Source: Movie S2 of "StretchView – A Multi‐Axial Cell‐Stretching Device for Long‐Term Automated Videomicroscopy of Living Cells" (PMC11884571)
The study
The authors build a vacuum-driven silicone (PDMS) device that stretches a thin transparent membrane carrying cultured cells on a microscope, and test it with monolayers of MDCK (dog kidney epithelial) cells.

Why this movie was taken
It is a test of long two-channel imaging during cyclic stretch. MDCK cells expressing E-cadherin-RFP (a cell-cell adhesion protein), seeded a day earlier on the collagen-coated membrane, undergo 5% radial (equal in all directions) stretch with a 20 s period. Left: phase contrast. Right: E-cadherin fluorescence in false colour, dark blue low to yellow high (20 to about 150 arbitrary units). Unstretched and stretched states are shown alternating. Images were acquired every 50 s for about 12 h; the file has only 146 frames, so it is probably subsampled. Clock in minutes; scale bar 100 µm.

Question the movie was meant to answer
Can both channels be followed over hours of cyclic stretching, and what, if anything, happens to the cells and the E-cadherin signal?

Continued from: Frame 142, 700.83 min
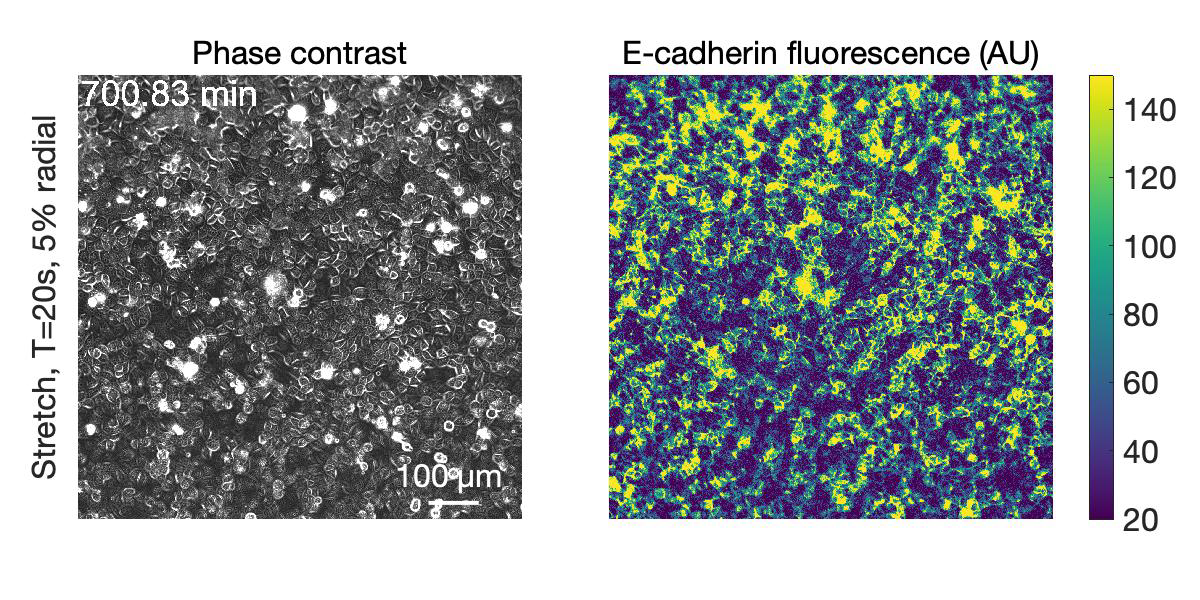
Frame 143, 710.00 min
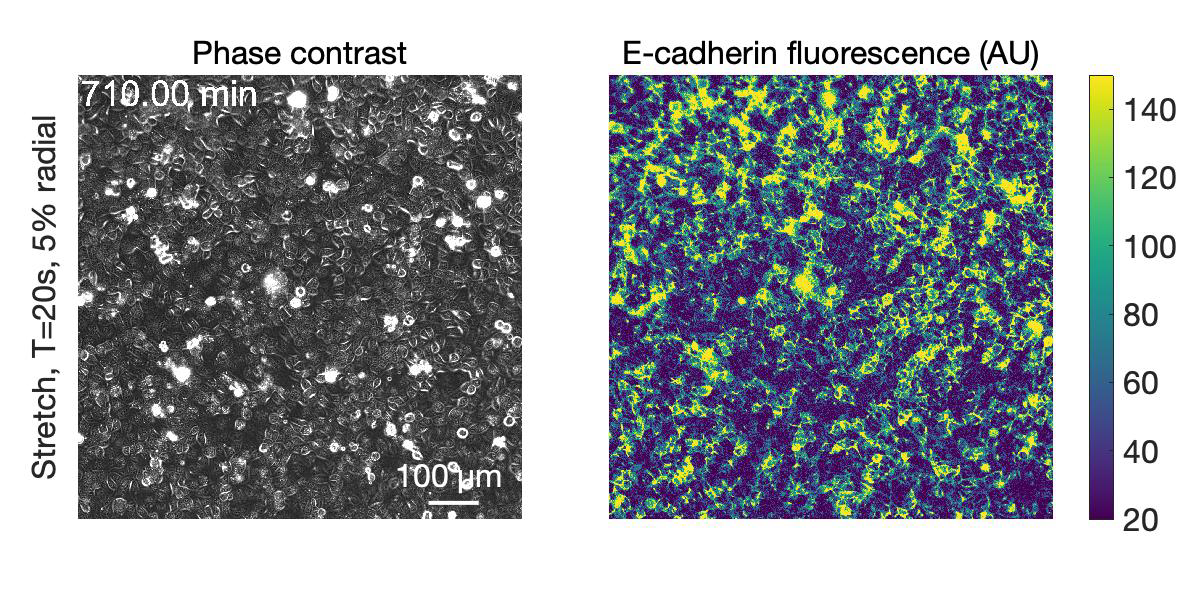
The sheet is re-extended by the membrane, so its cells again carry tension through their junctions and collagen attachments. Landmarks lie about 6-7% farther apart in both directions, somewhat more than the nominal 5%, and no new gap is resolved. The dark patch below and right of centre keeps its place among the surrounding cells, which argues against a tear. E-cadherin-RFP dims broadly while its bright and faint cell groups keep their places. That fits the reversible stretch effect described earlier and gives no sign of junction loss; these opposite states cannot test for further net accumulation.

Most extruded-looking bodies move with the sheet, so they are still attached. The shrunken cell left of the central remnant stays compact without daughters, as expected for death. Above it, toward the remnant, the cell that rounded earlier remains a ring with a brighter lobe on one side; division, extrusion and blebbing remain possible. Above the remnant, a strongly labelled region that was flat at 700.83 min now contains a clear ring, so a cell there rounds up within about 9 min. After nearly 12 h, adhesion still transmits the cyclic strain.

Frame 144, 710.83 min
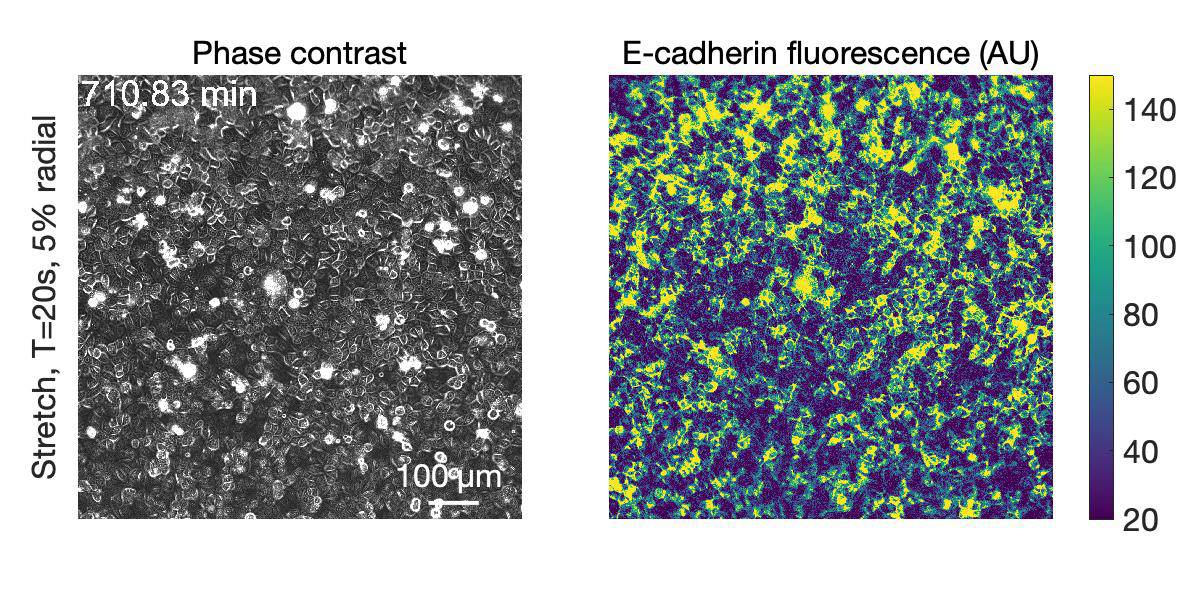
The sheet recoils with the membrane into its relaxed state, unloading its junctions after the stretch seen 50 s earlier. Landmarks move about 6-7% closer in both directions and more cell borders turn phase-bright, probably because the compressed cells become taller, although focus may contribute. The dark patch below and right of centre narrows with its surroundings and no new gap is resolved, again arguing against a tear.

E-cadherin-RFP brightens broadly, but bright and faint groups keep their places. New junctions could hardly form so widely in 50 s, so label packing remains the likeliest cause, with focus possibly adding.

The shrunken cell left of the central remnant stays compact with its fluorescent spot. The cell above it, and the newly rounded cell above the remnant, are ring-like in both states, making a focus artefact less likely; their fates are unresolved. Overall, adhesion withstands nearly 12 h of cycling while single cells are lost. Compared in the same state, E-cadherin-RFP is still edging upward, somewhat more slowly than in the middle of the recording, but without an unstretched control in this movie stretch cannot be credited.

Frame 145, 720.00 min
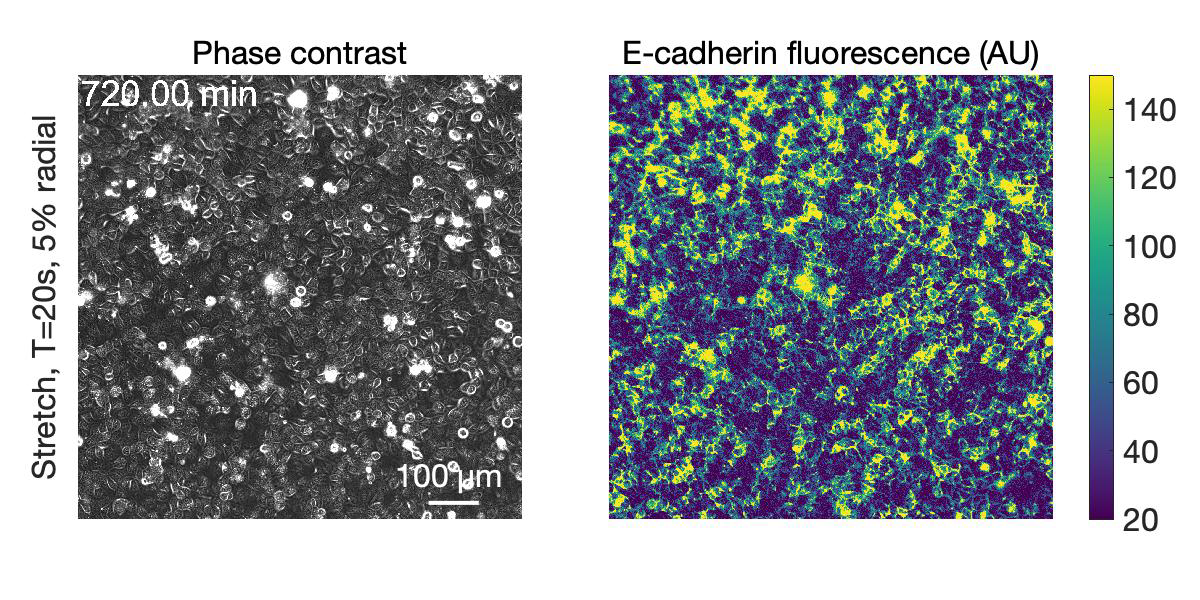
The sheet is pulled back into its stretched state, so its junctions and collagen attachments are loaded again at 12 h. Landmarks lie about 6-7% farther apart in both directions, close to the applied strain, and no new gap is resolved. The dark patch below and right of centre keeps its place among its neighbours and does not open into a tear. E-cadherin-RFP dims modestly, while the bright and faint cell groups persist. This again fits reversible label dilution rather than junction loss, although opposite states cannot reveal slow turnover.

The shrunken cell left of the central remnant stays compact without daughters, and the compact body and ring beside the remnant are unchanged. The ring near the shrunken cell, visible in the stretched state at 710.00 min, is gone in the same state now, with only small curved outlines where it was. It therefore probably flattened back into the sheet, as a dividing cell would after some 40-60 min of rounding, although separate daughters are not resolved. The cell above the remnant is still round after about 10 min and its ring is more even; division and extrusion remain possible. Below and right of centre, a ring beside an older ragged body has itself become ragged, which favours death.

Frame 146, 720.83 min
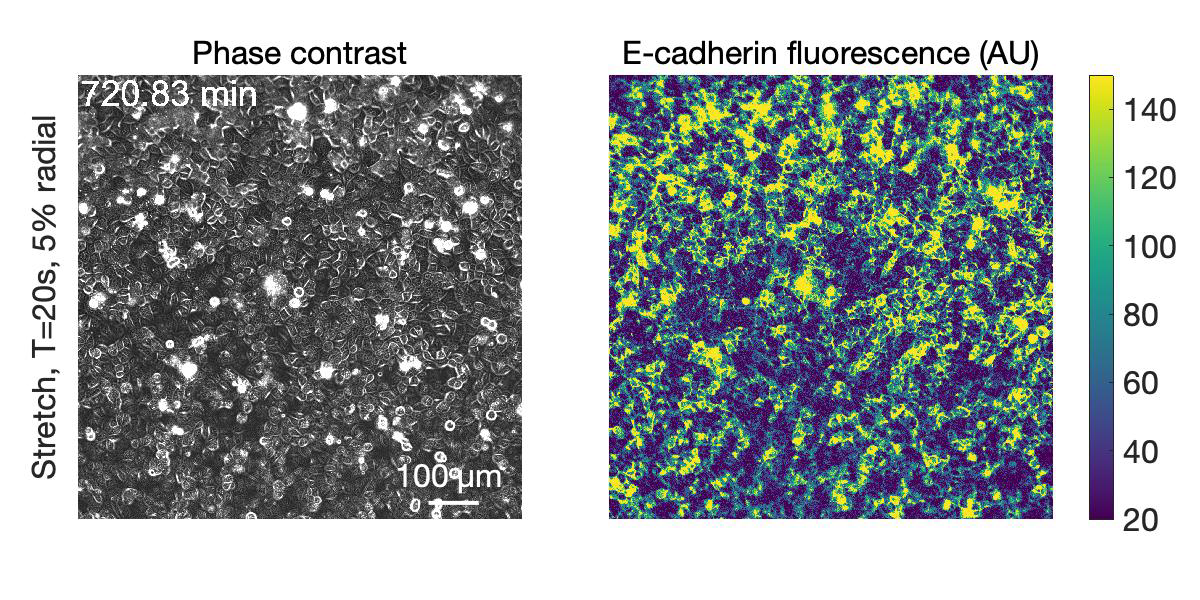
The sheet recoils with the membrane into its relaxed state, taking load off its junctions and collagen attachments. Landmarks move about 6-7% closer together in both directions, and the compressed cells' borders become more phase-bright. No new gap is resolved, and the dark patch below and right of centre stays enclosed by its neighbours, so the tissue still behaves as a coherent, reversibly deformed sheet after 12 h.

E-cadherin-RFP brightens modestly while its bright and faint groups persist. Label packing, perhaps with focus, explains this better than junction assembly within 50 s.

The shrunken cell left of the central remnant stays compact without daughters, and the compact body and ring beside the remnant are unchanged. The ring that vanished near the shrunken cell is absent in this state too, so its loss is a real flattening rather than a stretch-linked focus effect. The newer ring above the remnant persists in the relaxed state; division or extrusion remains unresolved. Both channels therefore remain followable for 12 h, although this movie alone cannot attribute cadherin gain or cell loss to stretch.

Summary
These MDCK cells form a continuous epithelial sheet, gripping collagen through integrins and one another through E-cadherin linked by catenins to actomyosin. The sheet follows the membrane and recoils reversibly: landmarks move about 6-7% apart and together in every sampled pair from 0 to 720.83 min, with no resolved tear. The strain neither grows nor fades over 12 h, so the tissue stays coupled to its membrane.

In matched states, E-cadherin-RFP rises over hours. Outlines are sparse at 0 min, more often closed by 280 min and widely joined by 630 min. The rise is slight in the first hour, then steady, and only modestly slower after about 630 min; it has not stopped at 720 min, when the displayed mean is nearly double its starting value. Superimposed on it, the signal brightens with each recoil by about as much as packing more tissue into the same area predicts.

Single cells fail throughout. The large granular cell collapses at 11-40 min, another spread cell from about 210 min and a broad labelled cell at 230-240 min. Refractile bodies increase from under ten to more than fifty and mostly stay attached. Neighbours probably seal these sites by crawling under and contracting around the dying cell, as shown in MDCK sheets (PMC7810754); here the dark rim around the first failing cell closes by 40 min, but the mechanism is not resolved.

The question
The movie answers the technical part clearly: both channels remain followable for 12 h, with recognisable cells and label patches in both states (710.00 and 720.83 min). It answers the biological part only partly. E-cadherin-RFP increases in both states, between relaxed frames at 280.83, 630.83 and 720.83 min and between stretched frames at 0.00 and 710.00 min. The sheet stays confluent while rounded, probably dying or extruded cells accumulate.

This movie has no unstretched control of its own. The paper's stationary companion (Movie S3) shows an essentially flat E-cadherin signal for 6 h and no visible build-up of refractile bodies, whereas its radially stretched companion (Movie S5) shows the signal roughly doubling in about 6 h. That favours stretch over maturation alone as the cause of the cadherin gain. It is weaker evidence on cell loss, since these are single small fields with different phase contrast. Slow focus and expression changes are not excluded, and clipping of the display can hide part of the late gain.

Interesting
First, failing cells differ in label: the cells collapsing at 11-40 and 230-240 min keep condensed E-cadherin-RFP, while the one failing from about 210 min is only weakly fluorescent and another, round by 200 min, hardly at all. The last three match their label before collapse, so high expressers probably retain or internalise cadherin. Confidence in the difference is moderate, in its cause low; caspase and membrane markers with confocal stacks, plus unlabelled dying cells, would test this.

Second, rounded cells have different fates. One beside the central remnant stays ring-like from 350 to 570 min, then shrinks by 580 min, and a second cell rounds up against it at about 620 min. This suggests extrusion without detachment and late death, or less likely mitotic arrest. Another, upper left of the remnant, rounds at about 660-670 min and flattens again between 710 and 720 min, as a dividing cell might, though daughters are not resolved. Confidence that the first is not normal mitosis is high, but the cause is uncertain. Histone and caspase reporters, with unstretched controls at several densities, would separate crowding, strain and arrest.

Third, bright and faint patches persist for hours while label increases, suggesting inherited expression differences and limited mixing, but over 12 h the pattern only partly resembles its start. Confidence is moderate. Clonal tracking, antibody staining for total E-cadherin and FRAP would distinguish expression from junctional stability.

